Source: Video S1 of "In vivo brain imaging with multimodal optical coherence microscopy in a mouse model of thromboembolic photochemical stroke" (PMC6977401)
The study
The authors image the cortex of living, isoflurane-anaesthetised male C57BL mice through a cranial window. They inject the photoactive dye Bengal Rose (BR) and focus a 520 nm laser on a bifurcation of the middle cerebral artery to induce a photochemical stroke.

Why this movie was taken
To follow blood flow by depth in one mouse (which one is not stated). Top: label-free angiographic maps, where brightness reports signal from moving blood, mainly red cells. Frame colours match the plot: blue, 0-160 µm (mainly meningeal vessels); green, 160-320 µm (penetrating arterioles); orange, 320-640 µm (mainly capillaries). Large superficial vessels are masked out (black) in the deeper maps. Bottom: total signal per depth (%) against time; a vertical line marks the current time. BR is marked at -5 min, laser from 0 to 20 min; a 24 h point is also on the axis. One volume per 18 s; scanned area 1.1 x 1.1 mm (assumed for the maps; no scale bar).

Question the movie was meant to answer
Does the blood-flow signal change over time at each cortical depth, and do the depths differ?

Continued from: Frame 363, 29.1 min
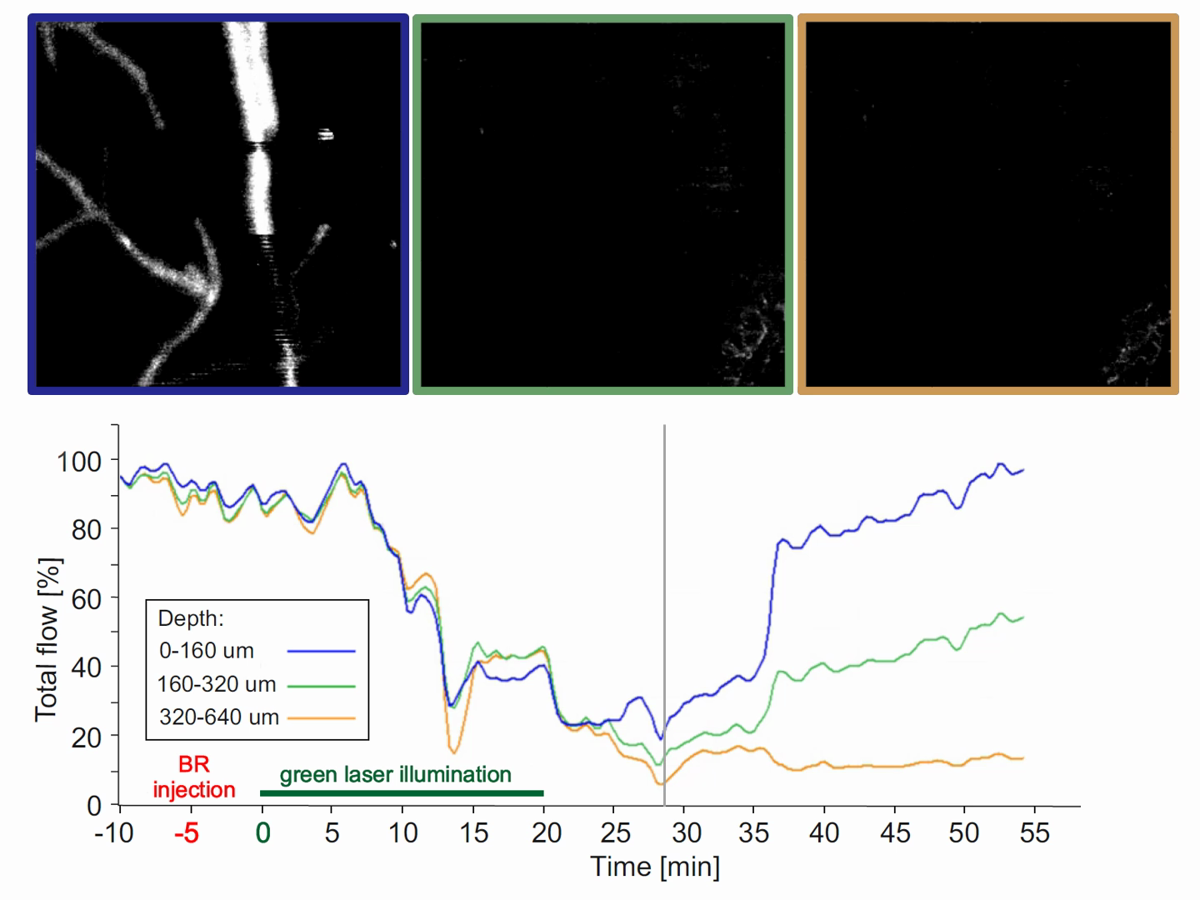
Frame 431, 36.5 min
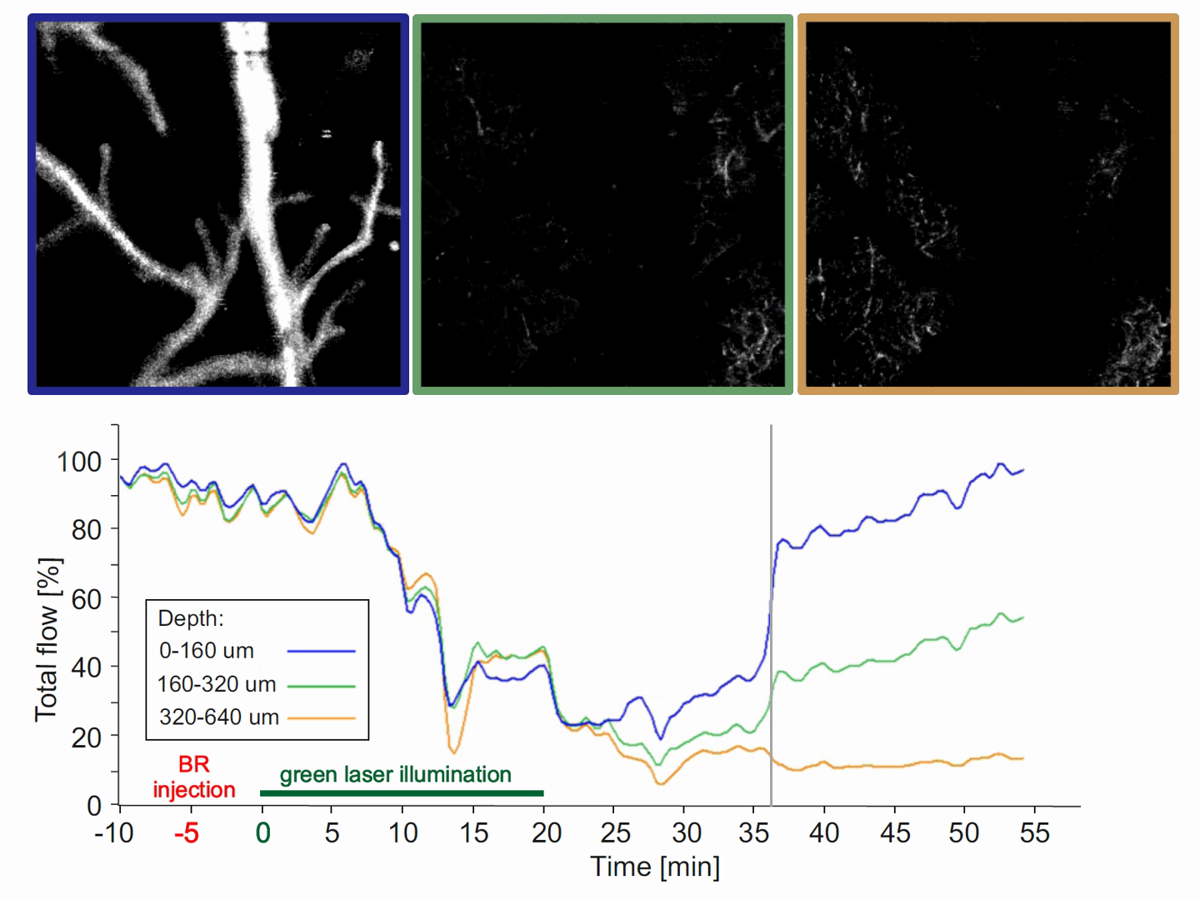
The left branch first nearly empties, then the main trunk reopens and the meningeal network largely reconnects, but the ischaemic core stays without capillary flow. On the plot's clock, near 29.1 min only the outer end of the left branch carries signal and the trunk is a split, striped thread. The left branch fills out again by 29.8 min and joins a vessel crossing the lower trunk. Left-bed capillaries begin returning then, mainly in the deepest map, after the lower-right corner, the same order as at about 14-15 min. Their loss was therefore partly reversible, favouring relaxing constriction or recovering pressure there over fixed plugging.

By 32.4 min the trunk is filled again, side twigs follow, and by 36.2 min the right-hand branch refills. Stripes persist in the trunk until about 35 min, suggesting a residual plug that then gives way, perhaps through platelet disaggregation or fibrinolysis.

Beside the trunk, tissue stays dark at both depths. Meningeal total reaches about 60%, intermediate about 30%, while capillary total peaks near 16% and slips to 13%. This supports no-reflow: capillaries may be plugged, constricted or compressed by swelling, although signal loss at depth could contribute.

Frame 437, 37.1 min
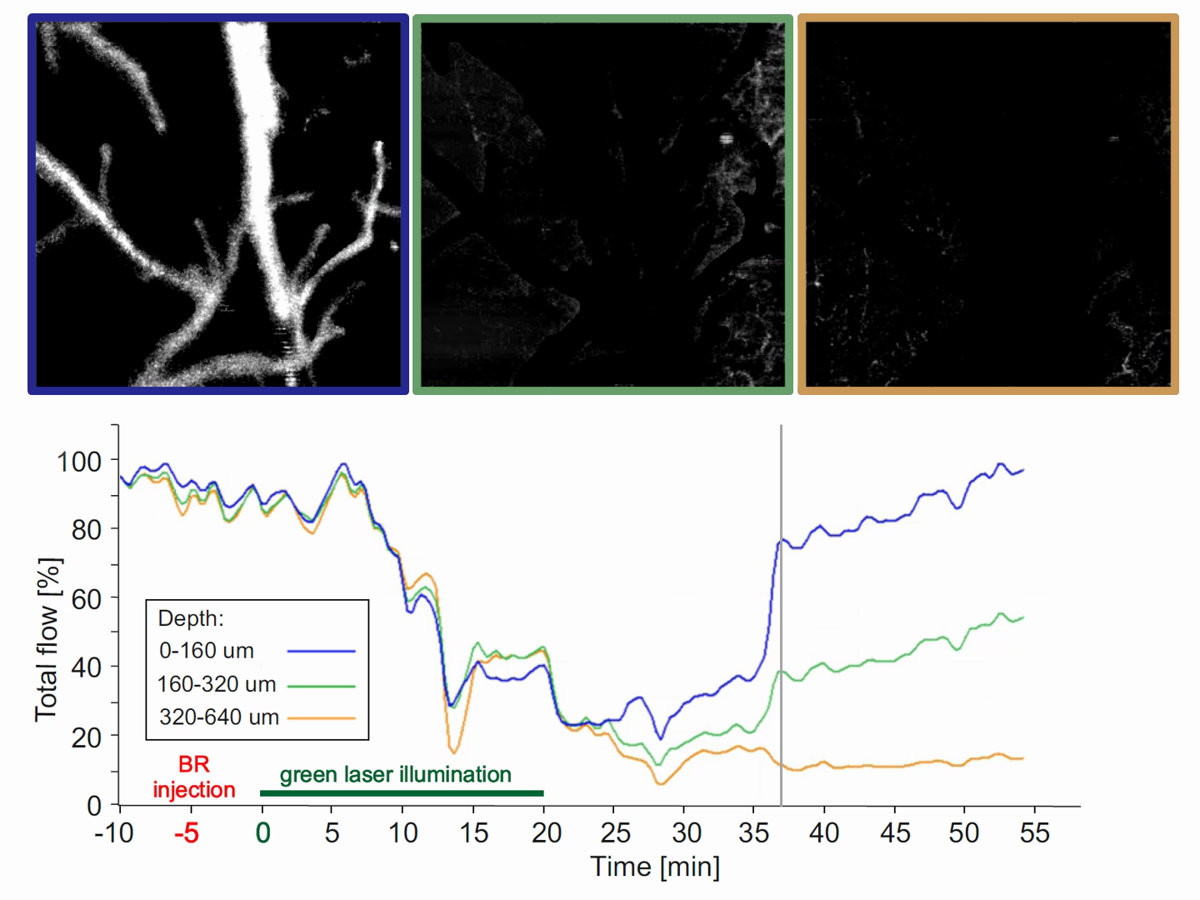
The lower trunk loses flow again, while the rest of the meningeal network stays open. By about 36.4 min on the plot's clock, a narrow gap appears just below the right-hand branch's origin; by 36.9 min the trunk beyond it is a thin, striped thread. A platelet plug re-forming or lodging there is likely, with spasm or colliding collateral supply also possible.

In the deepest map capillary signal almost vanishes within one volume, even in the lower-right corner, which drops from about 27% to 9% of baseline. In that volume the intermediate layer gains haze and vessel-like signal hugging the mask edges on the right. Opposite changes in adjacent layers fit the brain shifting in depth, perhaps through swelling or refocusing, more than sudden capillary arrest, although constriction remains possible.

Totals reach about 76%, 38% and 12% from surface to depth. The plot runs ahead of the maps and the meningeal map trails the deeper ones by a volume, so the surface vessels behind this jump are not yet on show, and the split cannot yet be read as no-reflow.

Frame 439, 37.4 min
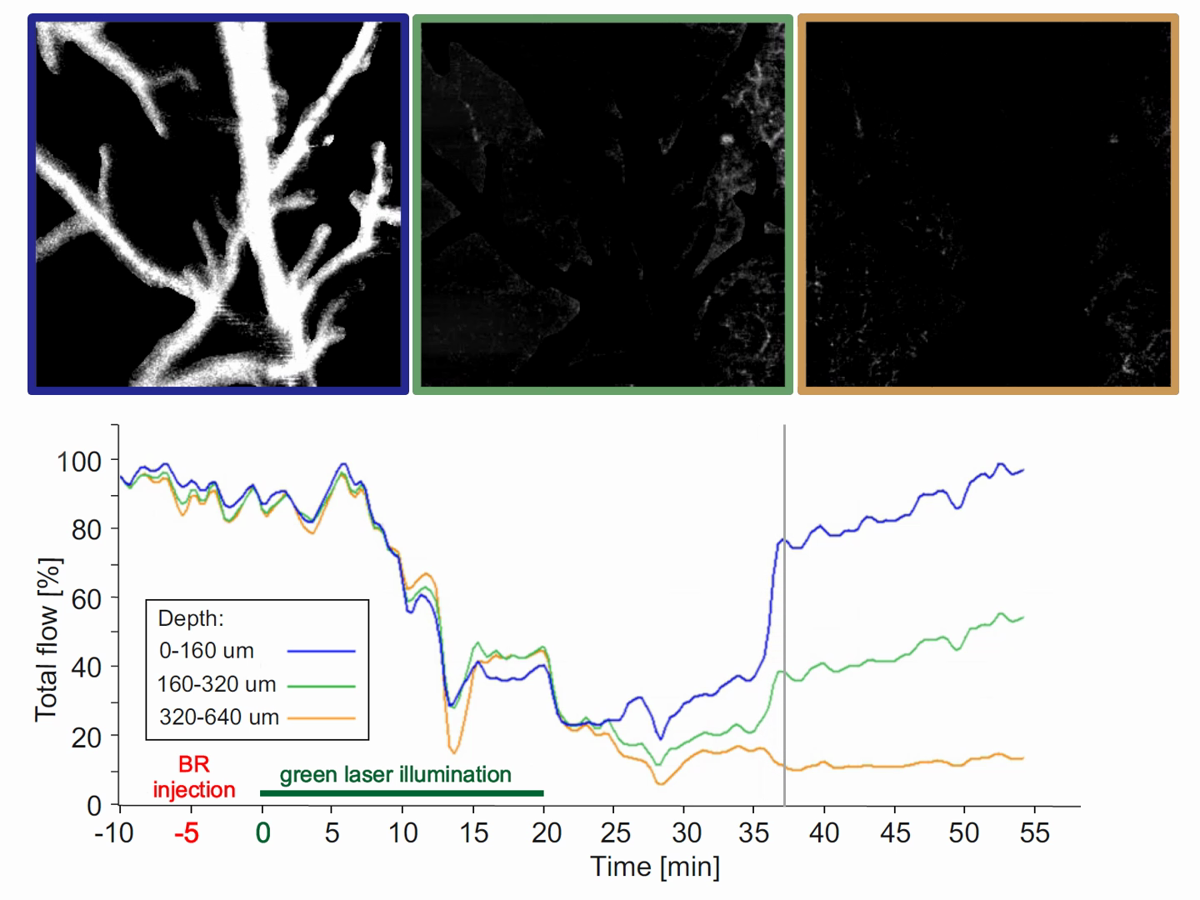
The main meningeal network reconnects almost completely within one volume, yet the cortex below stays nearly without capillary signal. On the plot's clock, by about 37.2 min the lower trunk has refilled through its recent gap, and the upper-right branch, lost since about 10 min, carries strong, continuous signal from the trunk. The plug in the lower trunk probably gave way, and the branch's origin may have been freed by platelet disaggregation, fibrinolysis or relaxing spasm.

The brain surface moves in the same volume. The left branch shifts by roughly 20 µm (taking the field as 1.1 mm) and broadens and brightens along with the other open vessels. Because the meningeal map trails by one volume, this is also the moment when deep capillaries vanished and the intermediate layer gained signal. Sudden reperfusion could swell the tissue and move it; alternatively, a shift in depth or focus could itself brighten the surface and dim the capillaries. Two reopened paths argue that some of the meningeal gain is real flow.

Capillary total stays near 11%, and the core remains dark at both depths. The core was dark before the shift, so no-reflow still fits there, but the last capillary loss elsewhere is confounded by the movement.

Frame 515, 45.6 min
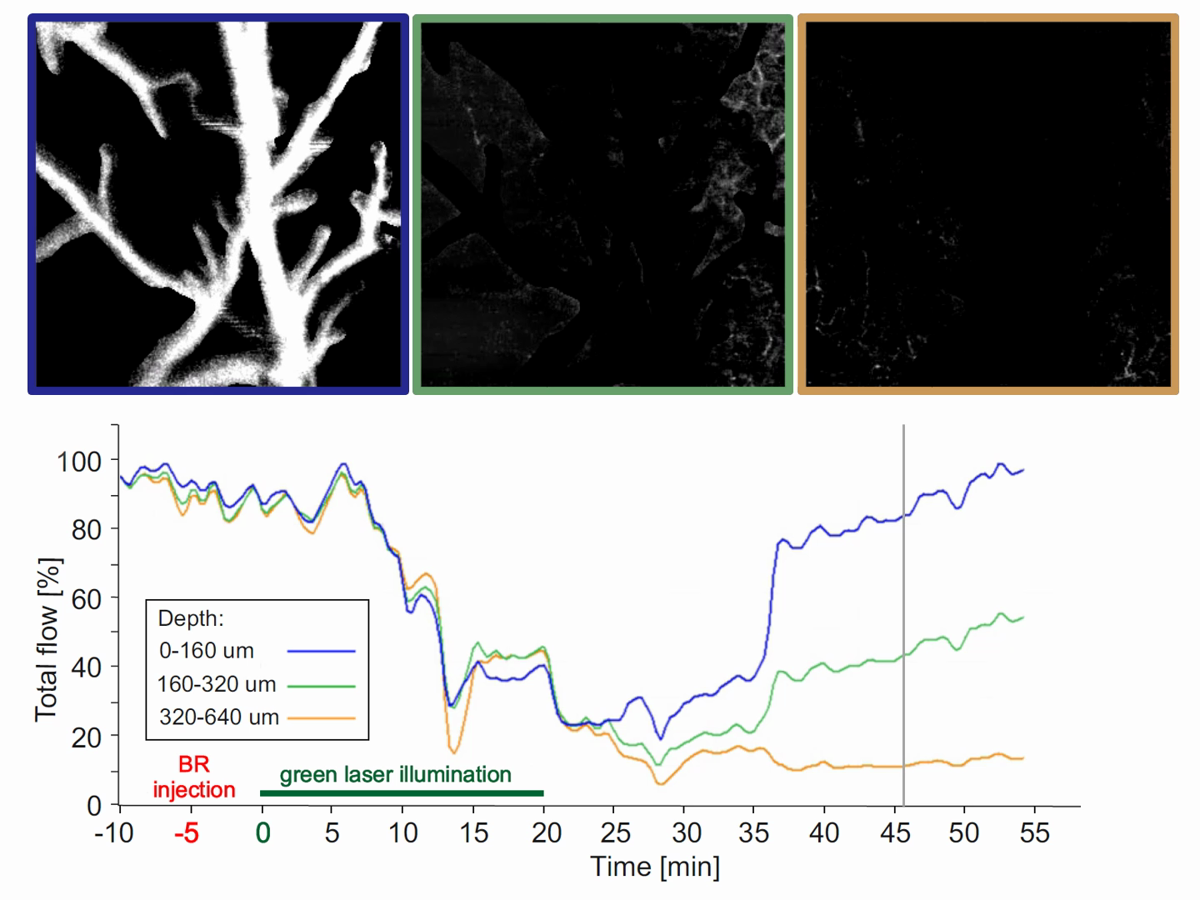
The meningeal arteries now stay open, while the capillary bed fails to refill. For about eight minutes the trunk and its right-hand and left branches remain filled without the collapses that recurred earlier. With the laser off for over 25 min, plug clearance is probably outpacing new platelet recruitment.

The upper-left link, lost since about 8.5 min apart from brief returns, begins to come back: from about 43 min stripes appear beside the trunk, and by 45.6 min a dim, winding path nearly joins the branch to it. This suggests slow or intermittent flow through a still narrowed vessel. Other vessels keep their breadth, and the brain keeps the offset of about 20 µm it took at 37 min; lasting dilation, higher pressure or this new position could each explain the breadth.

Meningeal total climbs from about 76 to 83% and intermediate from 38 to 43%, while capillary total stays near 11%. The intermediate gain is mostly hazy patches at the right edge, so it may not be true reperfusion. Capillary plugging, pericyte constriction or swelling could maintain no-reflow, but reduced sensitivity at depth cannot be excluded.

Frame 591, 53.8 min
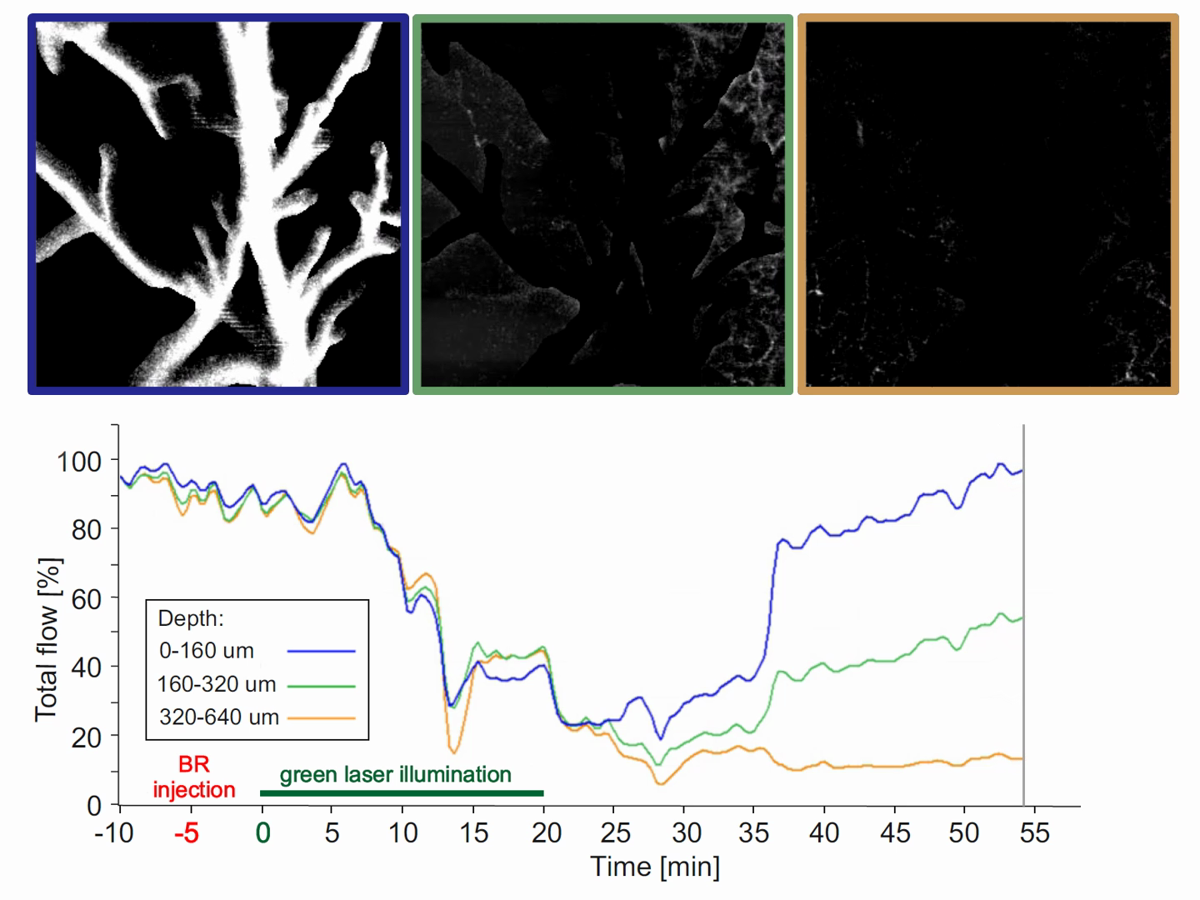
The cortex recovers from the surface downward: meningeal flow signal returns to its baseline level, intermediate flow only partly, and capillary flow hardly at all. By about 54 min on the plot's clock, totals reach roughly 97, 54 and 13%. The trunk and its main branches stay filled, so the clot-and-release cycle has probably ended there. The upper-left link still flickers: from about 46.5 min it joins the trunk as a thin, striped, continuous path in some volumes and fades in others, as expected of intermittent red-cell flow through a narrow lumen. Broadened vessels elsewhere may offset it, so a normal total does not mean a normal network.

In the intermediate layer, branching lines strengthen along the right side. I previously called this gain mostly haze, but part of it is probably true reperfusion; uniform haze in the left bed is less convincing. The core beside the trunk stays mostly dark, with short segments hugging vessel edges.

Below, only sparse fragments persist despite open arteries. This fits no-reflow, from plugged, pericyte-constricted or swelling-compressed capillaries, although swollen tissue, a brain still displaced or broadened vessels above could also weaken signal at depth.

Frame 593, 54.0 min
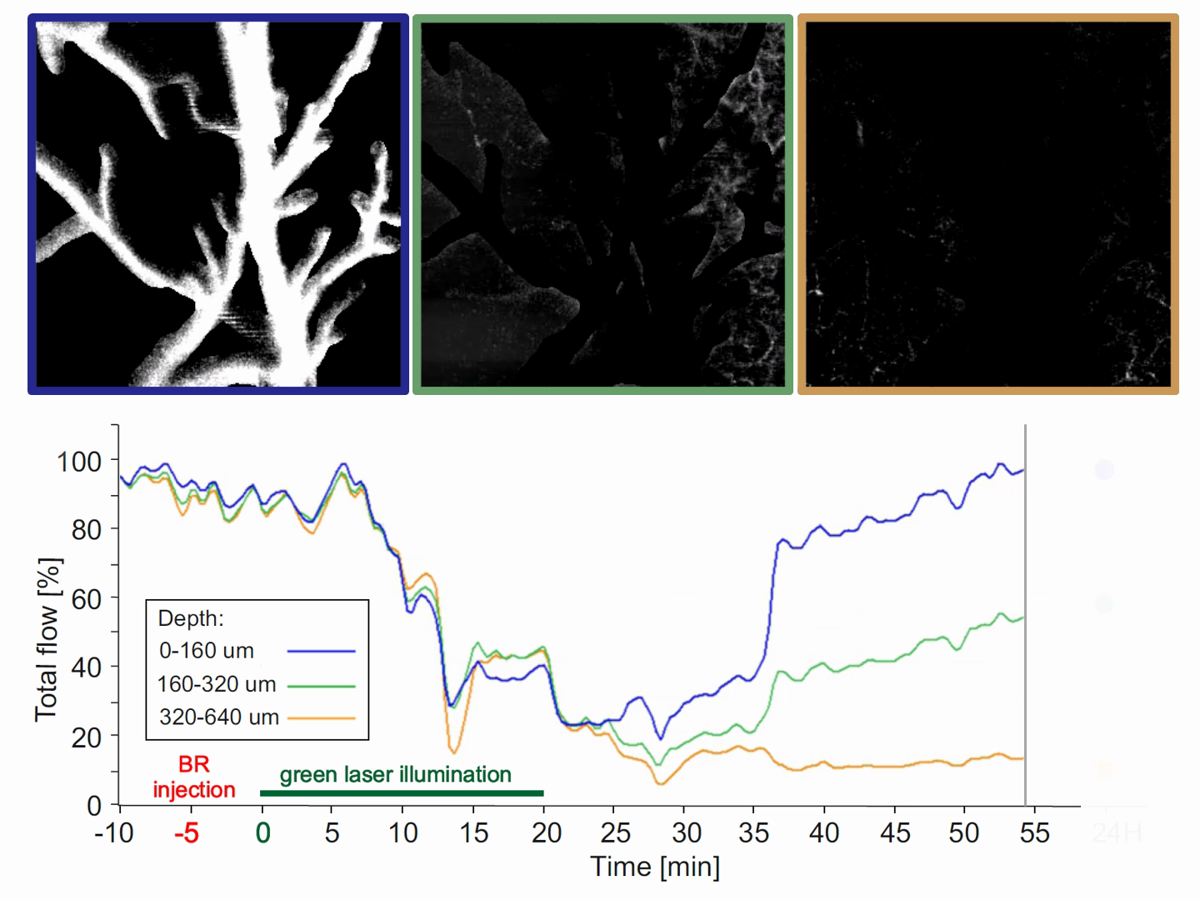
The upper-left meningeal link again joins the trunk by a thin, continuous, winding path, as it has done in some volumes since about 46.5 min. Stripes remain along it, so red-cell flow there is probably still slow or intermittent; this is another flicker, not a new reopening. The other vessels keep the same position and grain, so this is simply the last meningeal volume of the first hour, not a view of the next day.

The deeper maps do not change, and the core stays mostly dark. The 24 h points fading in on the plot lie near 97, 58 and 10% from surface to depth, close to the 54 min totals. If so, the capillary deficit outlasts restored arterial signal by a day. That makes brief spasm a poor explanation and favours lasting no-reflow, from plugged or damaged capillaries, although persistent swelling could still compress them or weaken deep signal. No vessel map accompanies these points, so which capillaries are missing at 24 h cannot be seen.

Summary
The cortex is fed from its surface: meningeal arteries supply penetrating arterioles, which supply capillaries. On the plot's clock, all three depths kept about 79-99% of scale through baseline, dye injection and the first 3 min of laser. The left branch then failed locally and regained flow by about 6.5 min. From 8.5 min, branch links were lost, and the main trunk closed, reopened and closed again between 10 and 13.4 min, probably through unstable platelet plugs in light-injured vessels. Near 13.9 min deep signal almost vanished as the left branch also emptied, then returned in patches while tissue beside the trunk stayed dark. Totals held near 40% until 20 min. Flow fell again soon after the laser stopped, and near 28.4 min deep signal and the left branch failed together once more, with capillary total at about 6%. The trunk reopened in stages, and by 37 min most meningeal vessels had reconnected, in a volume in which the brain also moved by about 20 µm. At 54 min, totals were about 97, 54 and 13% from surface to depth.

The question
Yes, flow signal changes at every depth, and the depths come to differ. They fall nearly together until about 25 min, apart from a deeper capillary dip near 13.5 min, then separate. At the 36.5 min frame the plot shows meningeal signal rising steeply without capillary recovery; the 54.0 min frame shows filled arteries, partial intermediate signal and almost no capillaries, against dense meshes at -10.0 min. The 24 h points, about 97, 58 and 10%, suggest the split lasts, but no 24 h maps are shown. The movie answers clearly for signal, but only partly for perfusion: swelling, brain displacement or broadened surface vessels could weaken deep signal, the plot leads the maps by about 0.75 min, and this is one mouse without a light-only or dye-only control.

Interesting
1. The trunk repeatedly closed and reopened, even after the laser stopped. Platelet plugs probably broke up and re-formed (moderately sure); spasm could contribute. Imaging labelled platelets alongside vessel diameter, with and without an antiplatelet drug, would separate these.

2. Twice, near 13.9 and 28.4 min, both deeper layers darkened and the left branch failed in the same volume while the trunk above stayed full, and the lower-right corner then recovered before the left bed. A wave of arterial constriction, perhaps with spreading depolarisation, fits (still partly a guess); in the paper's camera recording of photochemical stroke, waves of pallor cross the cortex as surface arteries narrow. A brief pressure fall is the alternative. Recording cortical DC potential and blood pressure, with tissue structure to detect movement, would test it.

3. Much of the capillary loss came after illumination ended, and arterial reopening did not reverse it. This fits no-reflow, from plugging, pericyte constriction or swelling (moderately sure, because lost deep sensitivity could mimic it and the brain shifted as the arteries reopened). Two-photon imaging of plasma, red cells and labelled pericytes could show whether capillaries are blocked, narrowed or merely undetected.

